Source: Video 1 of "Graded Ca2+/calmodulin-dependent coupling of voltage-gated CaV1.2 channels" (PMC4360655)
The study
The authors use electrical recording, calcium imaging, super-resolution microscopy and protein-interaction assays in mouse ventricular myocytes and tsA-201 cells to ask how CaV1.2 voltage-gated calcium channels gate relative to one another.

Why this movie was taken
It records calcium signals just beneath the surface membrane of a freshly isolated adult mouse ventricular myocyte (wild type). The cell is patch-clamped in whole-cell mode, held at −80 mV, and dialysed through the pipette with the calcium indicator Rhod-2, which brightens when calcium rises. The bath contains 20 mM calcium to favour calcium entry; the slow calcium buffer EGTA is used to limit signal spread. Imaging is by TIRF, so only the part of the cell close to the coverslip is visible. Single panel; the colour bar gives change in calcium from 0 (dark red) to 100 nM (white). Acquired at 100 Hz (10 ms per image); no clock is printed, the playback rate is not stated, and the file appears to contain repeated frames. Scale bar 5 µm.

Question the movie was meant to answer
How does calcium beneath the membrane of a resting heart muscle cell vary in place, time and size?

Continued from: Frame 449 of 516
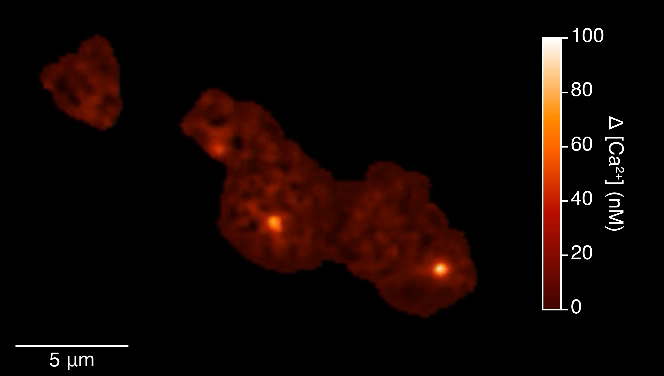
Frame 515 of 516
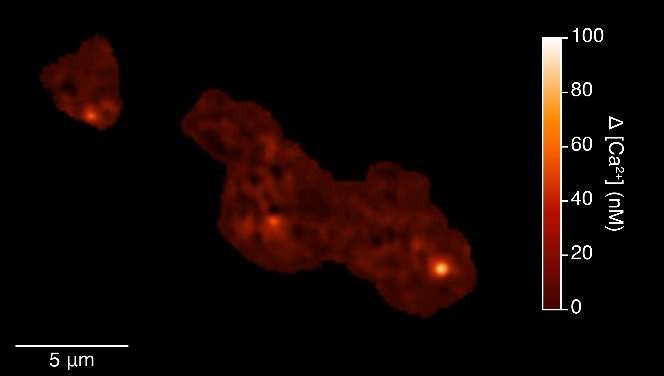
The myocyte returns to mostly moderate, flickering entry at the same fixed sites, with the far-end site the most persistent. That site is on in every image, for more than 60 in a row, swinging between about 50 and 100 nM and staying narrow, as a persistently active CaV1.2 cluster with a changing number of open channels would. The narrow-end margin is active for longer than it is silent: it reaches nearly 100 nM at once, smoulders at about 40–90 nM, shuts, returns for about ten images at up to 95 nM and then closes. The small footprint never exceeds about 80 nM, and it gives no broad surge.

The mid-footprint's two groups both stay available. The one active at frame 449 peaks at about 100 nM and weakens; its neighbour about 0.75 µm away then smoulders at about 40–60 nM, both reach about 70–90 nM together for two images, and the neighbour later persists while the first is silent. This overlap and separation strengthen the case for two groups that can gate separately.

Across the movie, resting entry is concentrated at a few membrane sites whose timing and size vary widely. Stepwise growth and loss suggest cooperative CaV1.2 gating within clusters, but these images alone cannot prove it.

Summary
The resting ventricular myocyte admits calcium through a few fixed membrane sites, most probably CaV1.2 clusters. At −80 mV these channels rarely open, but the inward drive is strong, and EGTA and diffusion keep most signals near their source. No clock is printed, but no two frames are identical; if each is one consecutive 10 ms image, the movie lasts about 5 s. At frame 1, spots reach only about 40–50 nM. By frame 63, sites differ in firing rate and size. The small footprint first exceeds 100 nM at frames 87–89, and from frame 111 it does so repeatedly. The narrow-end margin surges by frame 175, and the mid-footprint by frame 233. All four sites are active at frame 275, the mid-footprint dominates at frame 393, and the small footprint surges again near frame 435. By frame 515 the far-end site is the only strong one. Signals sometimes build or fall stepwise, sometimes within one image. Long bouts and prompt restarts poorly fit single store releases. Sites peak out of step and no wave is seen, so gating appears local.

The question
The movie answers the descriptive question clearly for place and time, and partly for size. Calcium rises at a few recurring sites, mostly under 1 µm and at most just over 1 µm across, while most membrane stays within about 15 nM of baseline (frames 1, 133, 275, 393, 515). Each site alternates between silence, brief flickers and long bouts, largely on its own schedule (frames 153, 199, 387). Events last from one image to about 80 (mid-footprint, frames 229–308). The far-end site is above 45 nM in about 70% of images, the small footprint in about 55%, and the margin and mid-footprint in about 40% each. Peaks range from about 45 nM to above 100 nM, but saturation hides the true maxima. Stepwise changes (frames 233, 317, 419) suggest cooperative opening without proving it. No channel block or store depletion is shown, so the source is inferred. In the paper's companion movie, tsA cells expressing CaV1.2 show compact, recurring signals of 100 nM or more after depolarization, so CaV1.2 entry alone can plausibly make signals this large.

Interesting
1. The mid-footprint site contains two groups about 0.6–0.75 µm apart that sometimes surge together but also gate separately (frames 301, 435, 478). Their signals are modestly correlated, partly through spillover, whereas the widely separated main sites show little or no positive correlation. Two groups are likely; calcium coupling between them is a guess. Unsaturated traces, with EGTA versus the faster buffer BAPTA, would test it.

2. The far-end site becomes steadily busier, from about a third of images early on to every image late, yet stays narrow and barely exceeds 100 nM, whereas the small footprint switches between silence and broad surges (frames 275, 435, 515). The contrast is clear. It could reflect fewer channels with higher activity, perhaps from local phosphorylation, though distance from the coverslip matters. Channel mapping at the same sites and kinase inhibition would help.

3. The same site can shut within one image or in stages, then reopen soon after (narrow-end margin, frames 376–378 and 449; small footprint, frames 224–231). One-image losses show that calcium clears quickly, so staged declines probably reflect channels closing in turn. Loss of coordination or partial calcium-dependent inactivation could explain them; confidence is low, since clipping hides the start of most declines. Faster, unsaturated imaging with barium replacing calcium, read electrically, or with mutant calmodulin, would separate them.

